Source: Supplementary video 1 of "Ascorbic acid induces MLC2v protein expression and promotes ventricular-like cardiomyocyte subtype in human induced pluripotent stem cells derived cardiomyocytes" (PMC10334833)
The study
The authors turn human induced pluripotent stem cells (hiPSCs) into cardiomyocytes, culture them with or without ascorbic acid, and test its effect on sarcomere and ion channel proteins, mitochondria, metabolism, action potentials and cell subtype.

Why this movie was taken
It shows cells from a reporter line, MLC2v-mEGFP hiPSC, in which the gene for MLC2v (the ventricular isoform of myosin light chain 2) is tagged with GFP. Green fluorescence therefore reports MLC2v protein. The cardiomyocytes made from this line (MLC2v-CMs) were kept to a late culture stage that the authors call D60C; the text presents this movie before describing the test media. Single panel, apparently the fluorescence view; a companion movie shows the same area in bright field. There are 67 frames; frame interval, magnification and scale are not given, and no clock or scale bar is visible in the frames supplied.

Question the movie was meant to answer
At this stage, where in the field is GFP signal seen, and does anything in the field move or change over time?

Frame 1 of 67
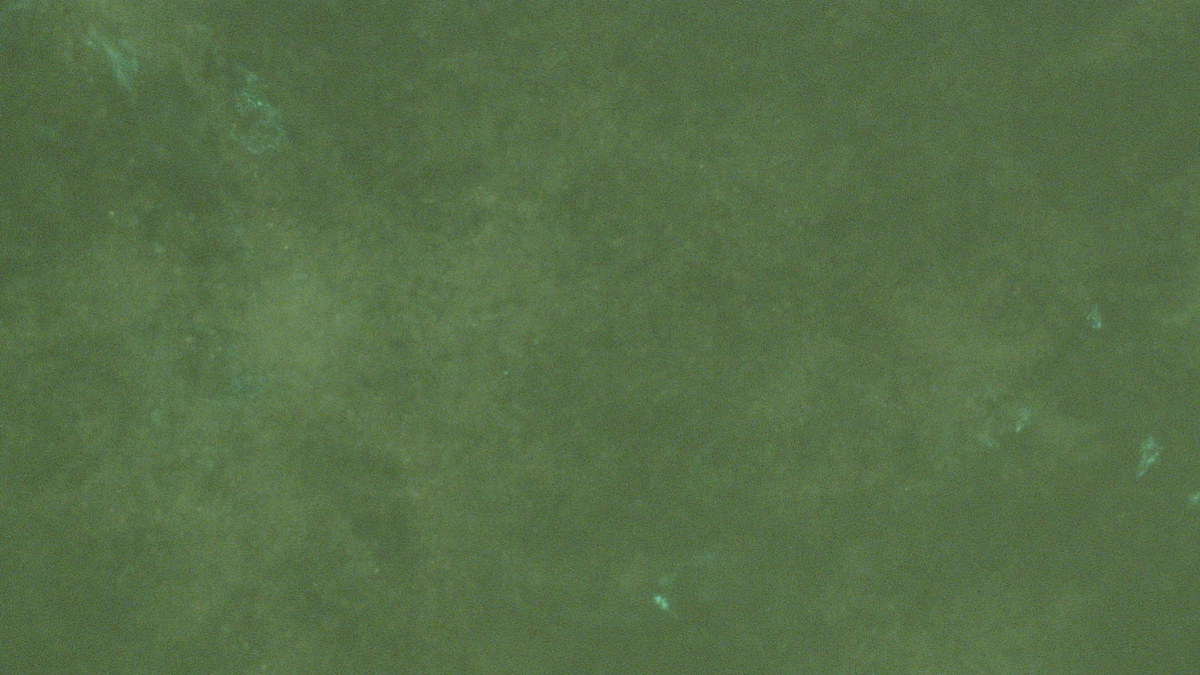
These are heart muscle cells made from human stem cells, and in them the ventricular regulatory light chain, MLC2v, carries mEGFP at its own gene. MLC2v sits on the neck of the myosin heavy chain in the thick filaments, where its phosphorylation tunes how readily myosin heads engage actin. In a working cardiomyocyte, an action potential admits calcium, the sarcoplasmic reticulum releases more, troponin frees the thin filament, and myosin shortens the sarcomeres. Immature cardiomyocytes commonly express the atrial isoform MLC2a, and those of the ventricular lineage switch to MLC2v as they mature, so the reporter tests which cells have made ventricular myosin at this late stage, and whether they contract.

Here, clear MLC2v signal is confined to a few scattered cells or small groups. One group is elongated and streaky, its neighbour forms a lacy patch, and several compact bright spots lie far away across the culture. The streaks could be myofibrils, but striations are not resolved; compact spots could also be rounded or dying cells. Between them lies a hazy glow, which may combine out-of-focus or weakly expressing cells with autofluorescence and medium background, so dim areas cannot be called MLC2v-negative. A single frame cannot show beating.

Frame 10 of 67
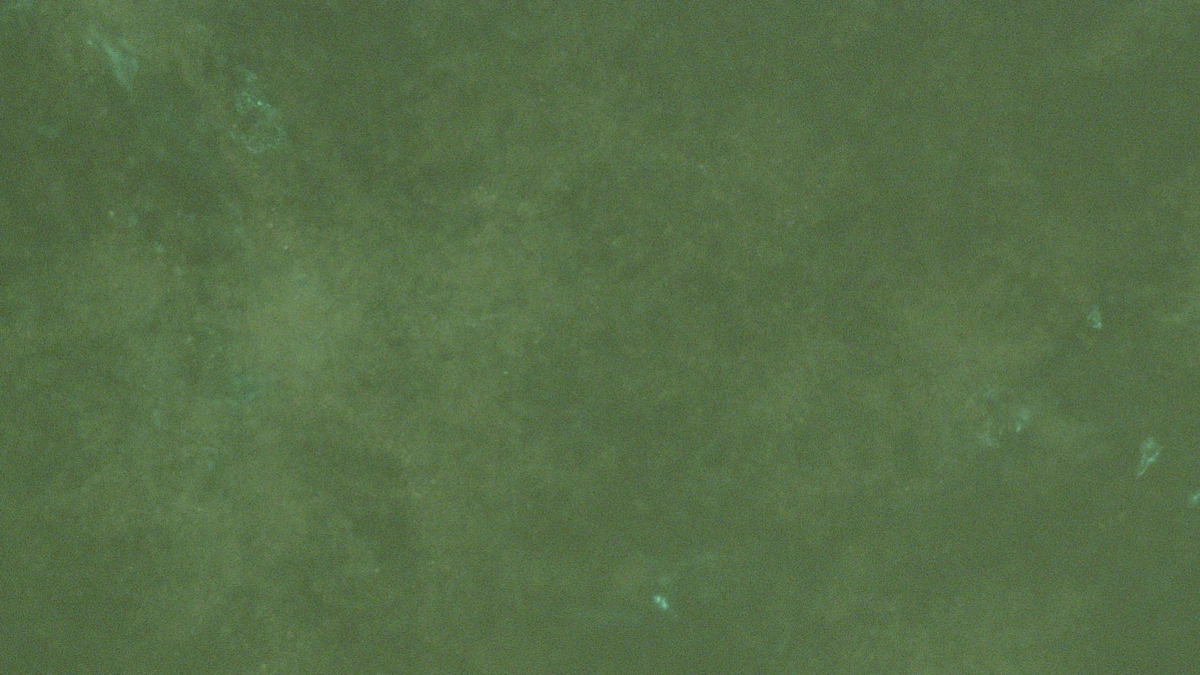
The cardiomyocytes beat once over this interval. From about frame 4 to frame 8 the MLC2v-labelled sites leave their resting places and spring back, all within a few frames and each in its own direction. The elongated group and lacy patch are pulled together toward the near edge of the culture, while the uppermost distant spot moves toward the angular spot and that spot moves toward it. The gap between those two shortens by about 2%, and the gap between the uppermost spot and the irregular patch widens slightly. Opposed pulls of this kind point to contraction in the sheet rather than a shifting stage.

Because mEGFP is fused to a structural myosin light chain, a beat shows as movement and not as a flash, and the labelled sites neither brighten nor fade. That fits protein held in thick filaments, where myosin light chains in mouse heart are replaced with a half-life of about 11 days (PMC9528119). The weakly labelled tissue well below the lacy patch stirs first, a frame or two ahead of the bright groups. The movement cannot say whether a bright cell shortens itself or is dragged by its neighbours.

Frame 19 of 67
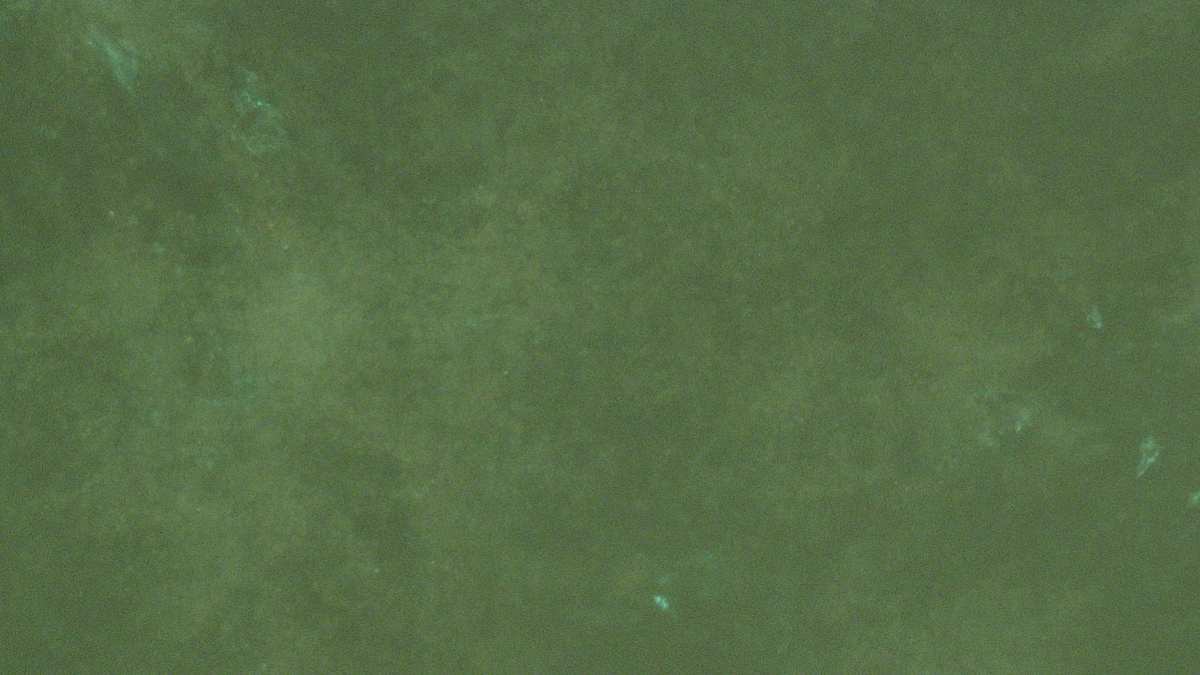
The sheet rests between beats. After the recoil of the first contraction, the elongated group, the lacy patch and the distant compact spots sit at their relaxed positions throughout, and the dim tissue between them is just as still. With no frame interval the pause cannot be put in seconds, but it already outlasts the contraction itself.

The return is informative. Every labelled site goes back to the place it held before, so the beat left no slippage, and the passive elasticity of the cells and their attachments probably restores the sheet's length once calcium is pumped away and the myosin heads let go. Cardiomyocytes in such cultures are typically coupled through gap junctions and adhesions, which would explain why sites so far apart moved and stopped together. The same few sites remain the only clear MLC2v signal, and no new positive cell appears.

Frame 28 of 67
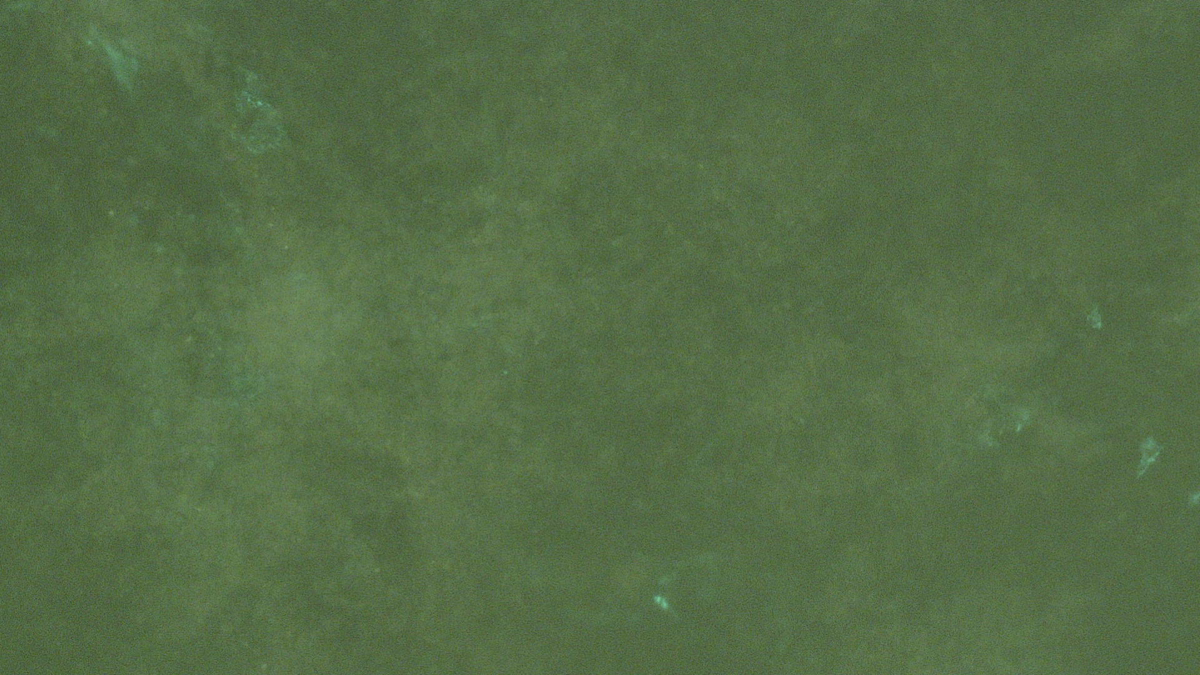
The culture beats again, about 16 frames after the first contraction. The uppermost distant spot moves toward the angular spot, the angular spot and irregular patch shift in their own directions, and the elongated group and lacy patch are pulled toward the near edge; all are nearly back by frame 24. Each site takes almost the same direction and distance as before, as expected if the same contracting tissue is attached to it in the same way.

The faint signal well below the lacy patch is part of this. With the dim tissue beside it, it moves first and outward, about a frame before the bright groups reach their peak, then swings back toward the lacy patch as those groups pull. The dim tissue is therefore mechanically active or firmly attached to tissue that is, whatever its MLC2v content. The faint patch matches the bright cells in hue, so it is probably a low-expressing or out-of-focus MLC2v cell. The broad haze differs in hue, which makes autofluorescence or background likelier there. No site gains or loses the protein.

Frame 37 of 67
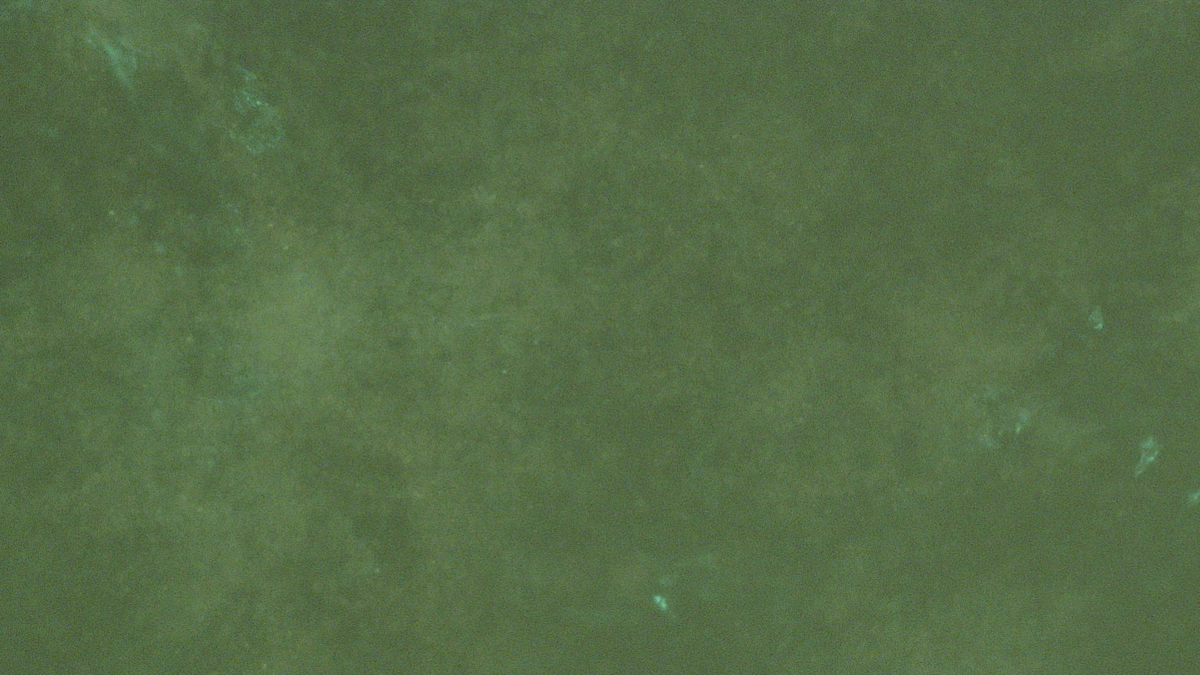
The culture rests and then begins a third beat near frame 35, about 15 frames after the second. By frames 36 and 37 the elongated group and lacy patch are displaced toward the near edge, the uppermost distant spot has moved toward the angular spot, and the interval ends with the sheet still contracted. The elongated group reaches its furthest point slightly after the distant spots, as it did before. MLC2v signal neither rises nor fades.

The tissue without clear MLC2v signal can now be judged better. Some tiny specks below the lacy patch differ in hue from the reporter, so they may be autofluorescent granules or attached debris rather than mEGFP. They can serve as position markers for the cells carrying them, and they show only a slight tug, while tissue on one side of the haze is pulled clearly toward the elongated group and lacy patch. The force is therefore uneven across the sheet, with moving regions beside nearly still ones. The dim tissue moves in its own pattern, so cells without clear reporter probably contract too, though passive stretching is possible.

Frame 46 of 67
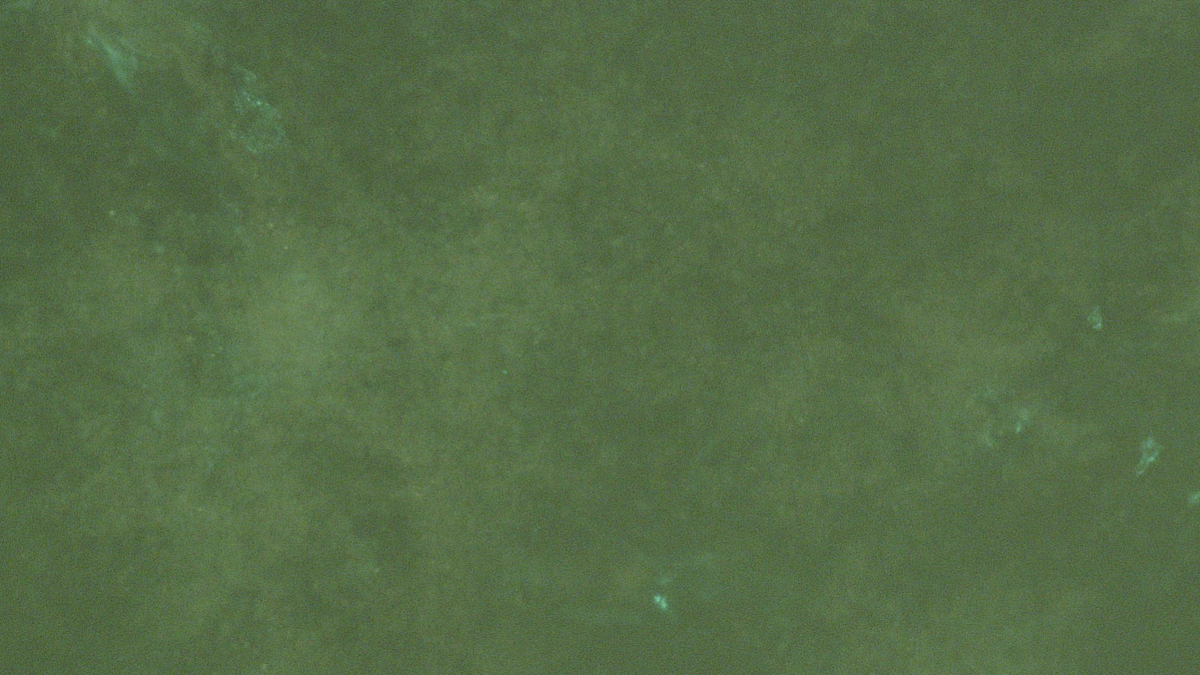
The sheet relaxes by about frame 39, rests only briefly, and contracts a fourth time from about frame 44. This beat comes roughly 8 to 9 frames after the last, against about 15 before, so the rhythm is irregular. Spontaneous firing in stem-cell-derived cardiomyocytes often varies in interval, and an early impulse from another site is a second possibility, but movement alone cannot choose between them. The uppermost spot and irregular patch are already returning at frame 46, while the elongated group is still well displaced.

That lag recurs from beat to beat: the distant spots lead, and the elongated group and lacy patch follow by about half a frame on average. Conduction across a coupled sheet could cause it, but so could slower contraction or a delayed tug from neighbouring tissue. The early beat is not plainly weaker; several sites move a little less than before and the elongated group moves as far as ever. MLC2v stays restricted to the same sites, probably reflecting uneven ventricular maturation or mixed subtypes, although cells out of focus could also contribute.

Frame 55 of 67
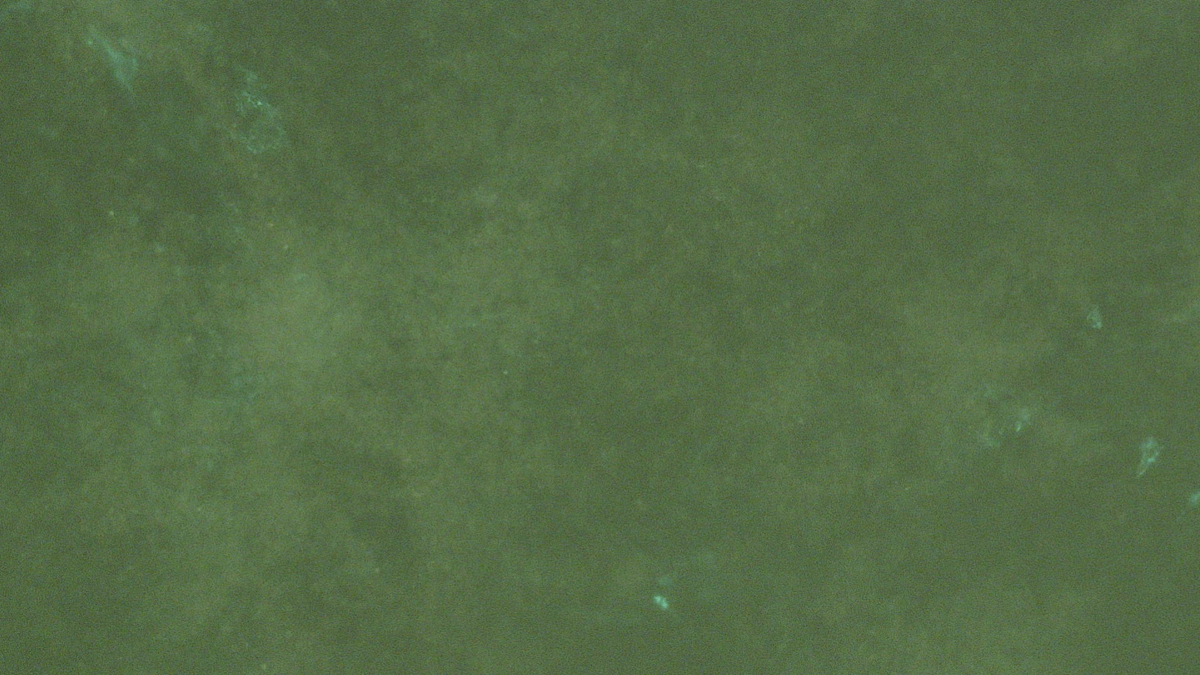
The culture finishes its fourth relaxation at about frame 47 and then rests to the end of the interval, with the labelled groups and dim tissue back at their relaxed positions. The lacy patch keeps its net-like pattern through contraction and recoil, as expected when intact myofilament networks are moved rather than rebuilt.

The distant compact spots deserve a second look. One lies within a fainter, irregular patch of similar hue, another has a faint streak beside it, and a third is angular rather than round. They may be the brightest parts of spread, attached cardiomyocytes, where myofilaments are dense or happen to be in focus. Their repeated movement with each beat shows that they are fixed to the sheet and not floating, although the one with the faint streak barely moves. A dying cell or an aggregate attached to beating neighbours would be dragged in the same way, so without resolved striations this does not prove that the spots contract themselves. The reporter gives no sign of new ventricular myosin accumulating over this interval.

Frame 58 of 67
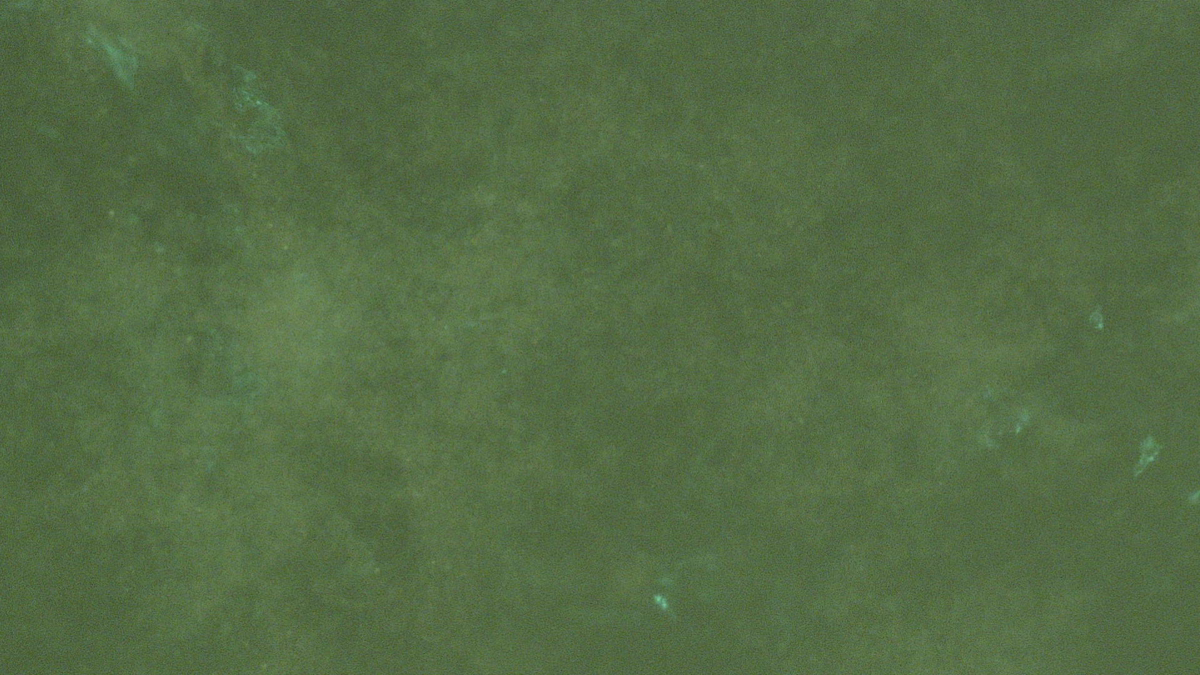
The cardiomyocytes begin a fifth beat, about 13 frames after the fourth. The weakly labelled tissue well below the lacy patch starts to move at frame 56, most of the sheet joins at frame 57, and by frame 58 the uppermost distant spot has moved toward the angular spot while the angular spot, irregular patch, lacy patch and elongated group are all displaced. The early start of the same weak region makes it a candidate for tissue activated early, though it may only contract sooner or be freer to move.

A few specks below the lacy patch share the reporter's hue and persist in place, and a faint elongated streak below the elongated group does the same. These could be dim or out-of-focus cells, or small fragments of myofibril, containing MLC2v. Their signal does not build, so they suggest weak sites that were already present rather than new expression. If they are mEGFP, MLC2v is probably graded between cells rather than simply on or off, although differences in depth could produce the same pattern.

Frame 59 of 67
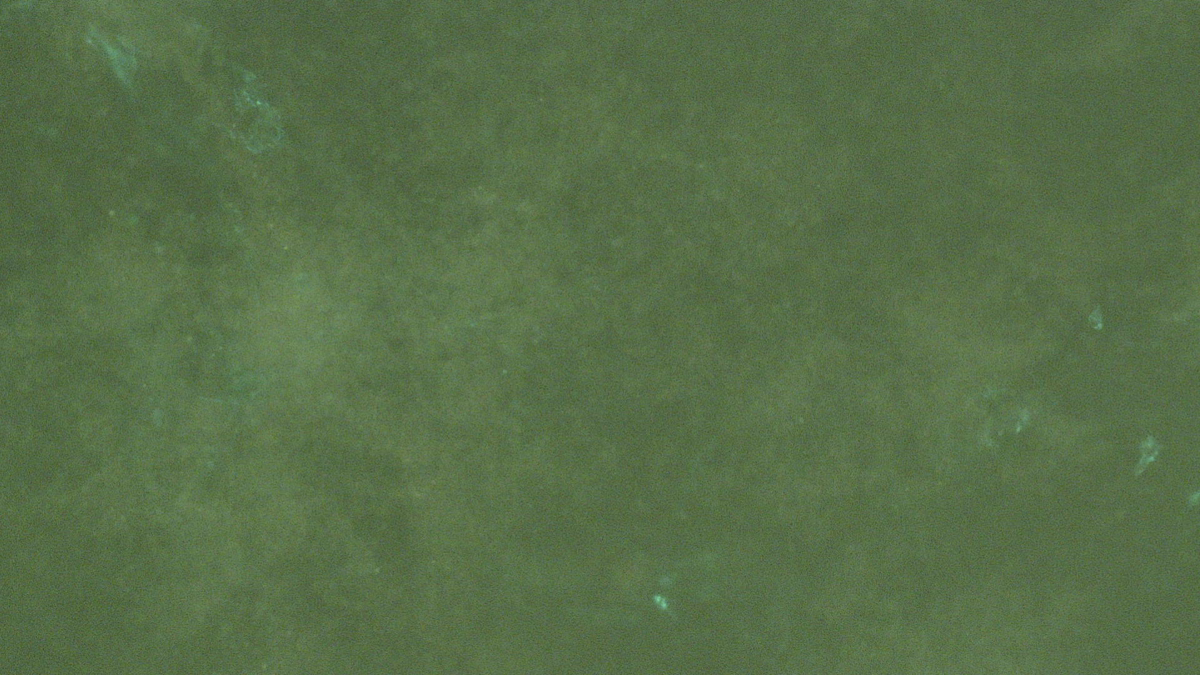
The fifth beat passes from contraction to relaxation in this single-frame step. The uppermost distant spot and the irregular patch have started back toward rest, while the elongated group is still held at about its full displacement. The two ends of the field are therefore slightly out of phase, with the distant sites letting go first, as in earlier beats.

The faint patch well below the lacy patch is now drawn toward it, having first moved the other way. Cells that contract early are often stretched back when their neighbours shorten, so this reversal probably reflects tissue tugging on tissue, though its own relaxation would contribute. The whole field brightens by nearly the same amount over bright sites and dim tissue alike, which points to illumination or exposure and not to a rise in MLC2v. The protein appears at no new site and fades from none.

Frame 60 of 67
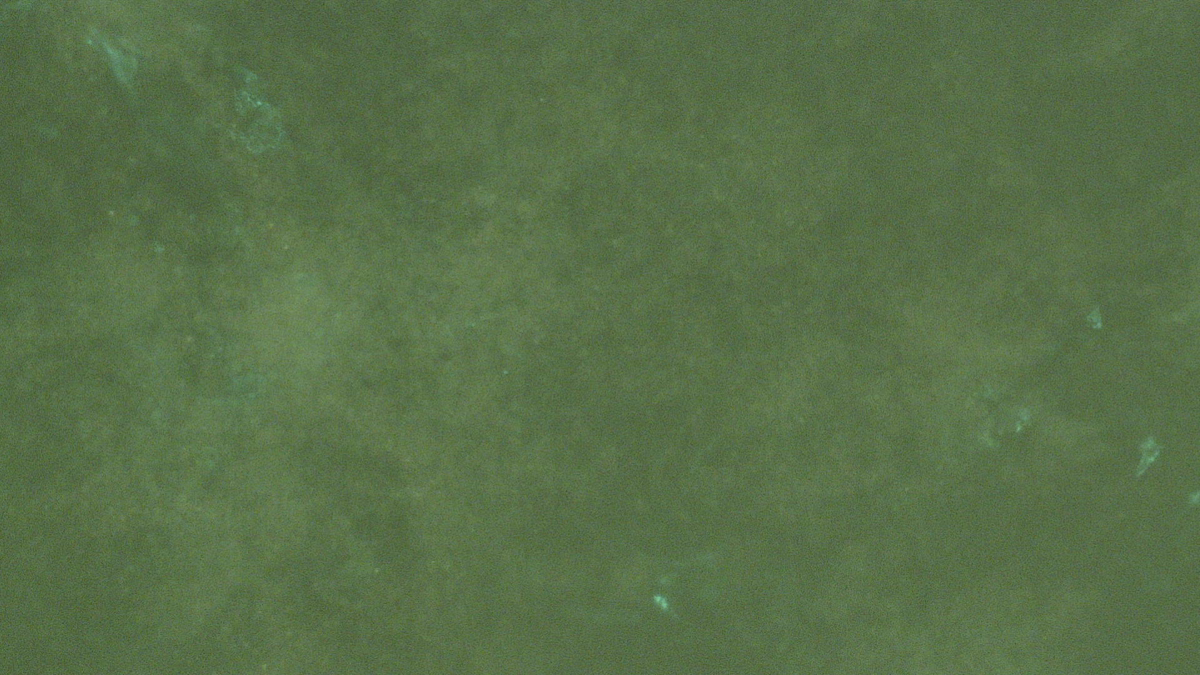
The sheet is relaxing. The uppermost distant spot has moved back toward the irregular patch to about its resting place, so its shift in this frame is recoil rather than a new twitch. The irregular patch is almost home as well, while the elongated group and lacy patch are only part of the way back. The elongated group therefore again lags behind the distant spots.

Relaxation needs calcium to be pumped back into the sarcoplasmic reticulum and out of the cell so that troponin can block the thin filament again. The reporter shows only the mechanical result, and slow release near the elongated group could come from its own myofilaments, a later activation or the tension of its neighbours.

The small further brightening is field-wide, so it does not report new MLC2v entering myofilaments. Ventricular myosin remains limited to the same scattered sites.

